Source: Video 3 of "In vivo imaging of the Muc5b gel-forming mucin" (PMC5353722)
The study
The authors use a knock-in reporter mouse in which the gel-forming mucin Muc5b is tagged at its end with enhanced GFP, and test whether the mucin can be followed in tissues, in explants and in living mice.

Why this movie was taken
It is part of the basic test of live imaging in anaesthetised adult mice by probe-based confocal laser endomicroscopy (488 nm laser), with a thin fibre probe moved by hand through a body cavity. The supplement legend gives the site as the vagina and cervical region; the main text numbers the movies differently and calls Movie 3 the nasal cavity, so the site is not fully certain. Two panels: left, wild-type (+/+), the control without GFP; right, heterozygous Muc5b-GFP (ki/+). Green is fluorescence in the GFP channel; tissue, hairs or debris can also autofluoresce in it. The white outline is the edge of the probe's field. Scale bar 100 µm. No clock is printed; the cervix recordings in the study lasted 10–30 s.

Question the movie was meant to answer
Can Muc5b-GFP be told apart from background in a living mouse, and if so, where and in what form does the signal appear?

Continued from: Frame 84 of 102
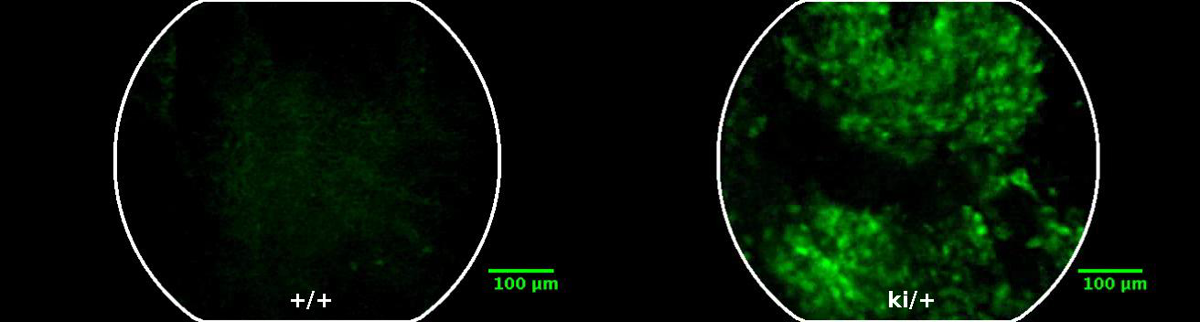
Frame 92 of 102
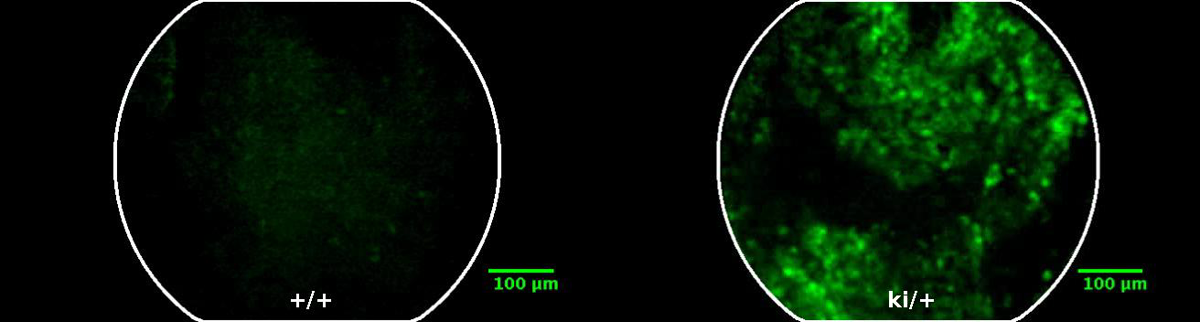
The knock-in mucosa is spreading further onto the probe, so the Muc5b-rich patch across the dark region gains area without visible release. Its outer margin advances by roughly 65 µm, mostly early in the interval, and then its bodies creep on together by some 20 µm, keeping their arrangement. Small dark gaps open among them, as expected if filled cells are being spread apart in a stretching epithelium. The fixed probe hole shows up again once the patch covers it.

A curved arm of bodies and dimmer mucosa now extends from the patch toward the main field. The two may therefore be parts of one wall bent around a hollow, rather than separate folds. The main field's brightest cluster meanwhile slides about 30 µm away from the gap.

The angular strand moves roughly 40 µm and shortens early into a compact body as mucosa appears around it. An edge of tissue coming into contact now seems as likely as stretched mucus relaxing. The wild-type mucosa remains faint haze.

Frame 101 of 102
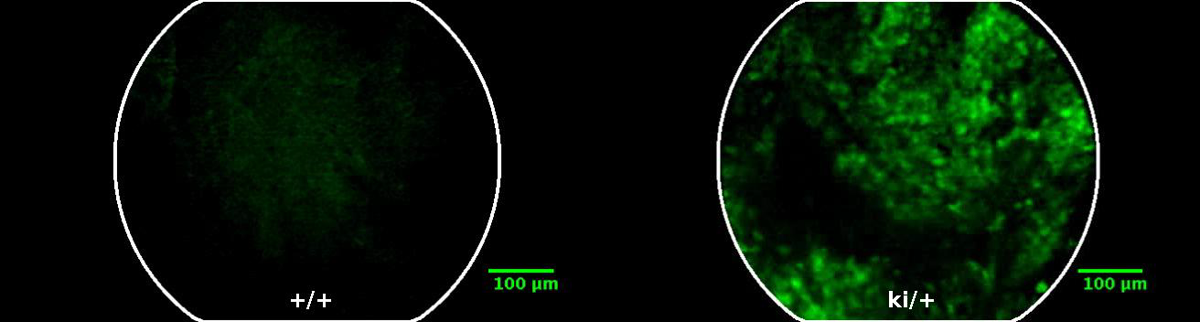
The knock-in mucosa is still being pulled and then pushed across the probe, rearranging Muc5b-rich epithelium without any visible release of mucin. At first the bodies only creep, and a dark gap opens among them to about 45 by 25 µm beside a column of bodies. This fits filled cells being parted at a crease, or a small area losing contact; no expelled plume appears to suggest discharge.

Near the end the patch lurches within a single frame, and a short row next to the gap moves roughly 50 µm. The main field's bright cluster shifts the same way by about half as much, so the wall deforms again; one continuous wall around the hollow could do this, although a common probe movement could also carry separate folds. The former strand, compact during the creep, moves about 40 µm together with the bodies beside it and dims by roughly a third. Its shared motion suggests that it belongs to the tissue edge or to mucus firmly attached there, and the dimming is more likely lost contact than release.

Dimmer bodies appear along the hollow's margin, probably through better contact. The wild-type mucosa remains faint haze, so the dense, mostly cell-sized signal is best explained by Muc5b, probably largely stored in secretory cells, although lumpy mucus is not excluded.

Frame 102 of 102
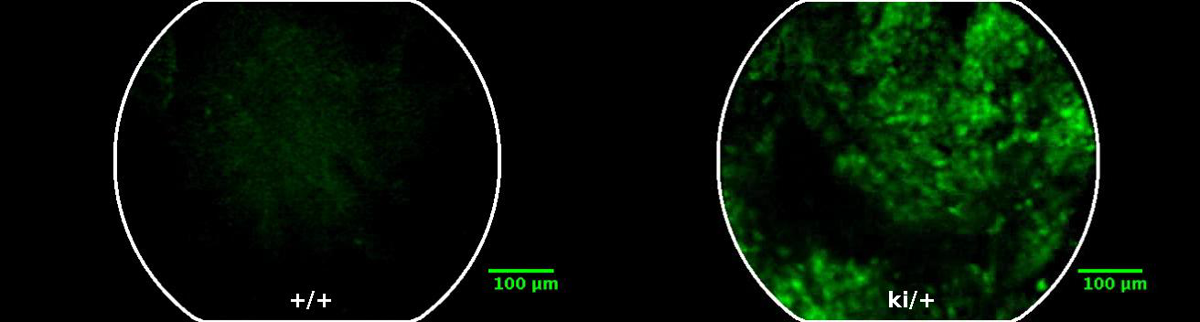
The knock-in mucosa has come almost to rest after its lurch, and its Muc5b stays in the same bodies. The short row beside the dark gap and the packed cluster next to it shift by only about 5 µm or less, with their shapes, spacing and brightness largely kept. The gap neither fills nor spreads, so there is no sign of mucin being discharged into it, though one frame interval is too brief to exclude slow secretion.

With motion nearly gone, the bodies remain compact and mostly cell-sized, so scan blur does not create this pattern. That again favours mucin stored in secretory cells, with lumpy mucus still possible. The dimmer signal between them is about as bright as the wild-type haze, so tissue background may account for much of it; secreted gel or out-of-focus cells could add to it.

The wild-type mucosa still gives only dim haze and a faint patch at the rim. The bright Muc5b-GFP bodies therefore stand clearly above background here, although individual spots may still be autofluorescent.

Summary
Secretory cells make Muc5b, store it condensed in granules and, as known from other work, release it by exocytosis to swell into protective mucus (PMC3776272). Because GFP is fused to Muc5b, its signal can report both stored and secreted mucin. The probe probably entered through the vaginal opening, where the knock-in showed only a weak band no brighter than wild-type haze (frames 1–14). Separate bodies, mostly 10–20 µm across, then appeared (by frame 27), becoming a dense carpet by frame 33, probably as the probe reached the cervix. The soft wall slid as a sheet with a cleft (frames 33–46), slid faster and deformed (frames 46–57), formed two bright lobes (frame 60), crowded together (frames 68–74), sheared apart (frame 80) and spread around a hollow (frames 92–102). These changes probably came from probe movement, pressure and contact: bodies kept their arrangement while travelling, and no expelled plume appeared. Stored mucin in an epithelium explains this best, though a cohesive, lumpy mucus coat could move similarly. Thin strands at tissue edges (frames 76–77 and 84) may be secreted mucus. No clock is printed, so frame numbers give only the order of events, not rates.

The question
The movie answers largely yes for the bright bodies. In frames 46, 60, 80 and 102 the knock-in's dense areas are several times brighter than the wild type, which shows only haze, specks and occasional lines. The early diffuse sheet does not answer it: its brightness matches wild-type haze, and the supplement legend reports light background in both genotypes at the vaginal entrance. The signal appears as packed, roughly cell-sized bodies, probably filled secretory cells, with a few strands, in line with the dots and threads the legend describes. The dim signal between bodies is not clearly above background. The legend gives the site as the cervix, and the nasal cavity has its own film in the set. In the study's films of vaginal mucus in proestrus and pregnancy, secreted mucin forms thick, saturated sheets without separate bodies, which supports stored mucin here, although their display settings may differ. One pair of recordings, with unmatched probe contact, cannot show how reliable the separation is, and any single spot may be autofluorescent.

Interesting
First, Muc5b is uneven: bright bodies lie beside dim mucosa, and dense fields beside sparse ones (frames 46–57). Cells may differ in type or in how recently they secreted. I am moderately sure of the unevenness, but not of its cause, since contact also varies. Fixed whole mounts stained for Muc5b and cell-type markers would test it.

Second, parallel streaks gave way to rounder bodies as the wall shortened (frames 63–70). Filled cells may change shape with tissue strain, or tilting may alter the view. Confidence is low to moderate; stretching explants carrying a membrane marker, with three-dimensional imaging, would separate these.

Third, strong deformation produced no visible mucin plume (frames 57–102). Stored mucin may withstand brief mechanical stress, although in airway epithelia shear can release ATP, which stimulates secretion (PMC3776272). Confidence is low, because slow or small releases would be missed and the few strands could be mucus. Holding the probe still over identified cells, before and after controlled pressure or applied ATP, would test this.

